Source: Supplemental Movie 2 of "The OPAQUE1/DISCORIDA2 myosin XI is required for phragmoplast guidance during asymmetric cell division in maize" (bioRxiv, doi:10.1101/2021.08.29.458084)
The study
The authors ask whether and when O1, an actin motor, acts in the asymmetric divisions that build maize stomata. In these, a subsidiary mother cell (SMC) beside a guard mother cell divides unequally into a small subsidiary cell next to the guard mother cell and a larger pavement cell. They compare o1 mutants with wild-type siblings.

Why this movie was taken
It is part of the live imaging of SMC division. It shows a homozygous o1-N1242A mutant SMC in developing leaf 5 or 6 of a 12 to 14 day-old seedling. The marker is CFP-TUBULIN, which labels microtubules, shown as one grey channel (brighter means more signal). Spinning disk confocal, 60X water lens; one Z-stack every 6 min, one frame per time point, 26 frames, one panel. No clock, scale bar or labels are visible in the two frames checked. The number of planes projected is not stated for this movie.

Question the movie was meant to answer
How do the microtubule structures of this mutant cell change during division, and how does the position of the new wall compare with that of the earlier preprophase band (the microtubule ring at the cell cortex before mitosis)?

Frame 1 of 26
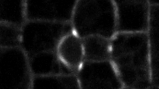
This young maize leaf is building a stoma. The small guard mother cell at the centre lies between two lateral neighbours, and the left neighbour is the subsidiary mother cell (SMC) preparing to divide. In a normal SMC, the nucleus moves against the guard mother cell and a preprophase band of cortical microtubules forms around that contact, marking where the new wall should join the old one. The band disappears as the spindle forms. After the chromosomes separate, a phragmoplast builds the cell plate outward, and actin and its motors are thought to help guide it to the marked site. This mutant lacks normal O1, so the movie tests whether band, spindle, phragmoplast or final wall placement goes wrong.

The SMC now appears to be in late G2 or prophase. CFP-TUBULIN is concentrated in two cortical spots just beyond either end of the guard mother cell contact, which fits a preprophase band cut in cross-section. Between them, a tubulin-rich shell surrounds a round, dark nucleus pressed toward the guard mother cell. Nuclear polarization and band placement therefore look normal in this mutant cell, and the two spots give a reference for the later wall. The patches on the guard mother cell's two sides are probably its own interphase band.

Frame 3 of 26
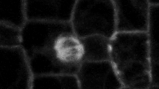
The mutant SMC has entered mitosis and is in prometaphase, with its microtubules moved from cortex to spindle. Six minutes in, tubulin had thickened into caps on the nuclear faces toward and away from the guard mother cell while both preprophase band spots weakened. By 12 minutes the spots are gone and fibres fill the former nuclear space, so the nuclear envelope has broken down. Dark gaps among them are probably chromosomes not yet aligned.

Band microtubules probably depolymerize as mitotic kinases rise, freeing tubulin for the spindle; the division site must then be remembered by proteins left at the cortex, which this marker cannot show. The spindle still abuts the guard mother cell, its main fibres running roughly toward and away from it, so entry into mitosis looks normal without O1.

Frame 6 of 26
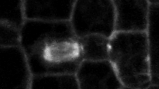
The mutant SMC has completed chromosome alignment and entered anaphase. By 18 to 24 minutes the dark gaps had gathered into one tubulin-poor band across the spindle, parallel to the guard mother cell contact, which fits a metaphase plate. Within the next 6 minutes, tubulin became concentrated at both poles, leaving a dimmer midzone. Kinetochore fibres probably shortened toward the poles after cohesin was cleaved, carrying the unlabelled chromatids with them.

The spindle also narrowed and lengthened, almost entirely because its far pole moved into the SMC, while the near pole stayed beside the guard mother cell. Sliding midzone microtubules could push the poles apart, with the near side blocked or anchored. Spindle orientation and separation therefore look normal without O1; no phragmoplast is clear yet.

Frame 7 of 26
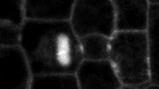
The mutant SMC has moved from anaphase into cytokinesis and built an early phragmoplast. Within 6 minutes tubulin has left both poles and now packs into a dense bar at the former spindle's midzone, roughly parallel to the guard mother cell contact. Leftover midzone microtubules, bundled by crosslinkers, probably seeded it, while falling mitotic kinase activity allowed new microtubules to form there as polar fibres depolymerized. The dim zones on either side probably hold the separated chromatids, and vesicles should be gathering at the midline, though no cell plate is resolved.

The phragmoplast is already wider than the spindle was, so it has probably begun expanding outward. Phragmoplast assembly therefore does not require normal O1. Both edges are still short of the cortex, and to reach the former band sites they must curve toward the guard mother cell. That guided expansion, where actin and its motors are thought to act, is still to come.

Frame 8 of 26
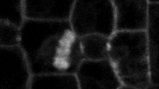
The mutant SMC is expanding its phragmoplast unevenly. Within 6 minutes the phragmoplast has lengthened and tilted: one edge has met the cortex just beyond one end of the guard mother cell contact, close to a former preprophase band spot. The opposite edge has moved slightly away from the guard mother cell and still lies in the cytoplasm, heading toward the SMC's end wall rather than the second band site. The first edge was probably captured by proteins retained at the division site, so at least one side can still be guided without normal O1. The tilt may reflect the whole phragmoplast pivoting as well as growing.

CFP-TUBULIN has dimmed along the whole structure, least at the free edge. This fits microtubules beginning to disassemble behind a front where new ones still form. In the study's wild-type movie, both edges reach their band sites within 6 minutes of the early phragmoplast, so this lag already differs from that example; still, the free edge could yet curve back.

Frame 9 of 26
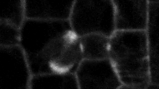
The mutant SMC's phragmoplast has hollowed out, changing from a solid bar to a ring-like form whose two edges are seen in section. Within 6 minutes, tubulin has almost vanished from the middle, leaving only a faint trace between two bright fronts. Microtubules probably disassemble where the cell plate has matured, and the freed tubulin supports growth at the edges, so this turnover works without normal O1.

The captured edge has stayed compact beside its band site. The free edge has advanced to almost touch the SMC's end wall and spread into a crescent. One arm tapers toward the guard mother cell, near the second band site, but most of its tubulin remains farther out. This could be microtubules bending around the unlabelled daughter nuclei, or a tilted front seen in projection. The arm might be the start of a late turn toward the site, so the front now looks off course, but the final attachment is undecided.

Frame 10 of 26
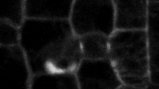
The mutant SMC has finished phragmoplast work on one side of the division while the other side remains active. Within 6 minutes, tubulin at the captured edge has fallen from a bright mass to near background beside its band site, while the guard mother cell's own bands persist, arguing against general bleaching or focus loss. The cell plate has probably fused with the parental wall there, after which phragmoplast microtubules disassemble, though neither plate nor fusion is visible with this marker.

The lagging front now lies along the SMC's end wall and has separated into two unequal, still connected lobes. The smaller has reached the side wall near the second band site, supporting a partial turn toward it. The larger, brighter lobe has shifted farther from the guard mother cell, so microtubule growth is probably continuing off course. Without O1, the front may be losing unified guidance, although a curved ring seen in projection could also look split.

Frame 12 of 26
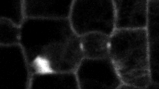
The mutant SMC has lost the part of its lagging phragmoplast nearest the second preprophase band site, and all remaining activity is now off course. Within 6 minutes the two lobes had pulled apart, making a real split likelier than a projection effect. By 12 minutes the smaller one, beside the side wall, has vanished while the guard mother cell's bands persist. It may have disassembled after its cell plate fused there, as probably happened at the first site, or collapsed without attaching; this marker cannot tell.

The larger lobe has meanwhile moved steadily along the end wall, away from the guard mother cell and almost to the SMC's far corner, becoming denser and brighter. Tubulin released by the other fronts probably feeds its growth. Without O1, phragmoplast turnover and advance evidently continue, but guidance to the marked site fails on this side. New wall may therefore be laid well outside the band position, though the plate itself is unseen.

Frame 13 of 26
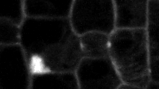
The mutant SMC has driven its remaining phragmoplast into the corner farthest from the guard mother cell, so the misguided front now meets the far side wall as well as the end wall. In 6 minutes its bright body has crossed the last gap to that wall and turned from slanted to roughly parallel with it. Behind it, only a dimmer foot remains along the end wall. This fits microtubules still forming at the leading side while those at the trailing side disassemble, perhaps where plate has matured, so the front probably moves by turnover rather than by sliding as a fixed bundle.

Tubulin stays bright on first contact with the side wall. The captured edge did too, clearing only about 12 minutes after touching its band site, so it is too early to call this wall resistant to fusion. However, the front had already run beside the end wall for 18 to 24 minutes without stopping, so lying along a wall is not enough to end phragmoplast activity here; it may also still be expanding above or below this view. Without O1, the front shows no sign of returning to the second band site.

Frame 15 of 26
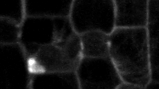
The mutant SMC is beginning to wind down its misplaced phragmoplast while microtubules return elsewhere in the cell. The remaining tubulin first packed tightly against the far side wall, then within 6 minutes shrank into two bright foci along that wall, joined by a dimmer foot on the end wall. The narrow gap between the foci, just short of the corner, may be where plate meets the side wall, with the foci being the two halves of the phragmoplast on either side of it; microtubules could instead be clearing there first, as in the middle earlier. Either way, contact seems to be followed by disassembly, so termination may still work without O1, but far from the second band site.

Faint fibres now cross the cytoplasm beside the vacuole and outline two rounded dark areas, one against the guard mother cell and one deeper in the SMC. These are probably the re-formed daughter nuclei, with released tubulin rebuilding interphase arrays, as also happens around the deeper nucleus in the study's wild-type movie. A new patch at the guard mother cell contact, near the second band site, could be returning cortical microtubules on either side of the wall; it does not show that the front returned.

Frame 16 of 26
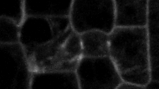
The mutant SMC has all but dismantled its last phragmoplast and is rebuilding interphase microtubules. Within 6 minutes, the two bright foci in the far corner have fallen to a diffuse haze with one weak spot, about 18 minutes after reaching the side wall, while the guard mother cell's bands persist, so this is real disassembly. It fits fusion of the plate with the wall far from the second band site, although the plate is unseen and the front could also have collapsed without fusing. Termination therefore seems late but still possible without O1.

Released tubulin has probably fed the new arrays: strands now flank the dark area against the guard mother cell, probably the subsidiary daughter's nucleus. One reaches toward the wall near the first band site; another runs inward from a brightening patch near the second. They probably grow from the nuclear surface or cortex, and some may line the new wall. The second-site patch is now about as bright as the small phragmoplast lobe that vanished beside it, so brightness alone cannot tell a returning cortical or nuclear array from phragmoplast tubulin entering this view; no bar-like front has formed there.

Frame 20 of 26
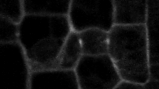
The mutant SMC has finished cytokinesis, and its two daughters are rebuilding interphase arrays around a boundary that matches the preprophase band on only one side. Within 6 minutes the far-corner phragmoplast haze was gone, and tubulin arched from the first band site around the subsidiary daughter's nucleus, while the bright second-site patch shifted outward along the side wall. By 12 minutes that patch had faded and a line from the first band site had replaced the arch. The arch was probably a brief perinuclear array; it left no lasting boundary at the second site.

The line has since straightened and sharpened, running obliquely toward the end wall and missing the second site. It probably represents cortical microtubules lining both faces of the unlabelled new wall, which may itself be flattening as it stiffens. The daughter beside the guard mother cell is therefore a skewed wedge, while the deeper daughter holds a rounded, faintly outlined nucleus. Without O1, division completes but placement fails on one side. The line frays into haze that continues along the end wall toward the far corner, so its exact junction is unclear.

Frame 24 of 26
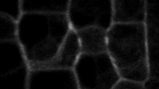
The two daughters are settling into interphase, and their boundary is not being corrected toward the second preprophase band site. Over 24 minutes the tubulin line has stayed anchored beside the first site, but its other end, formerly lost in haze, now bends away from the guard mother cell and continues as a faint edge just inside the end wall. The edge heads for the far side wall just short of the corner, level with the gap that separated the last phragmoplast's two foci. It probably traces microtubules along a curved wall laid by that phragmoplast, giving the subsidiary daughter a long tail. The haze could instead be the deeper daughter's cytoplasm, since the wall is unlabelled.

Tubulin has also risen on the subsidiary daughter's side wall, near the second site. This is probably a returning interphase cortical array in that daughter, the adjoining cell, or both; no line links it to the oblique boundary, so it does not indicate late repair.

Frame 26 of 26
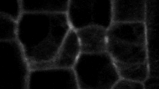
The two daughters hold the misplaced boundary as they settle into interphase, so the division ends uncorrected. Over the last 12 minutes its tubulin line keeps the same path: from the first preprophase band site, obliquely toward the end wall, then bending away from the guard mother cell. The bent part is now a little clearer, running just inside the end wall to the far side wall near its corner, where the last phragmoplast dwelt. This strengthens the case that misguided plate was laid there, although the wall is unlabelled. The side wall near the second site keeps its tubulin but gains no link to the boundary.

In this cell, the band, spindle and early phragmoplast looked normal, and phragmoplast turnover and disassembly continued without normal O1. The visible failure was guidance of one side, beginning about when the other edge first touched the cortex. This is consistent with an actin motor helping steer expansion toward the marked site; in o1 mutants more generally, phragmoplasts become misguided after initial contact [PMC10291019]. One mutant cell cannot prove cause.

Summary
Maize subsidiary mother cells (SMCs) mark their future wall with a preprophase band, then guide an expanding phragmoplast back to that site. In this o1 mutant SMC, CFP-TUBULIN first marked a polarized nucleus and two band spots flanking the guard mother cell contact (0 min). The band was gone and a prometaphase spindle present by 12 min; chromosomes aligned by about 24 min and anaphase began by 30 min. An early phragmoplast formed by 36 min.

Its expansion then became asymmetric. One edge reached a band site at 42 min and had largely disassembled by 54 min. The other went off course along the end wall and split into two lobes: the smaller vanished near the second band site, and the larger travelled to the far corner (66–72 min) and was nearly gone by 90 min. Interphase microtubules returned from 84 min, and from 102 min they lined a skewed boundary that was not corrected by 150 min. Loss of O1-dependent steering probably explains this; this allele is described as null [PMC13579333].

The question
The movie answers clearly for the microtubule sequence and partly for wall position. Band (frame 1), spindle (3–6) and early phragmoplast (7) look normal. Expansion goes off course on one side (8–13), before disassembly (15–16). In the study's wild-type movie, both edges reach their band sites within 6 min of the early phragmoplast and are gone about 12 min later; here the same course takes about 54 min. The inferred wall matches the band at one end only. From there it runs obliquely toward the end wall, misses the second site, and bends along the end wall to the far side wall near its corner (20–26). The wall is unlabelled, its bent part is faint, and other depths are unseen. One mutant and one wild-type cell cannot establish cause or frequency; about 20% of subsidiary cells are abnormal in this mutant [PMC13579333].

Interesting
1. The lagging front split (frames 10–12), and the lobe near the second band site vanished. Tubulin reappeared there briefly (frames 15–17). Some guidance may persist there, with the front torn between site and wrong path, but the later patch could be an interphase array. Low to moderate confidence, since projection could mimic splitting. Test: 3D imaging with a plate dye and TANGLED1, which still marks the division site in o1 mutants [PMC10291019].

2. The misplaced front took about 18 min to clear after touching the far side wall (frames 13–16), against about 12 min at the captured edge; with 6-min sampling this difference is small. The long detour therefore explains most of the delay. TANGLED1 can be recruited to aberrant fusion sites after the phragmoplast touches the cortex, less so in o1 mutants [PMC11234383], so fusion there could also be slower. High confidence in the prolonged phragmoplast, low in slow fusion. Test: time plate fusion at correct and incorrect sites across many cells.

3. The final boundary seems to run just inside the end wall, giving the subsidiary daughter a narrow tail (frames 24–26). It meets the far side wall level with the gap between the last phragmoplast's two foci (frame 15), as expected if plate lay between them. The plate may resist fusing side-on with a nearby wall, or cytoplasm may keep them apart. Moderate confidence in the path, low in the cause. Test: membrane and wall labels, electron microscopy, and following the daughter's later shape and fate.

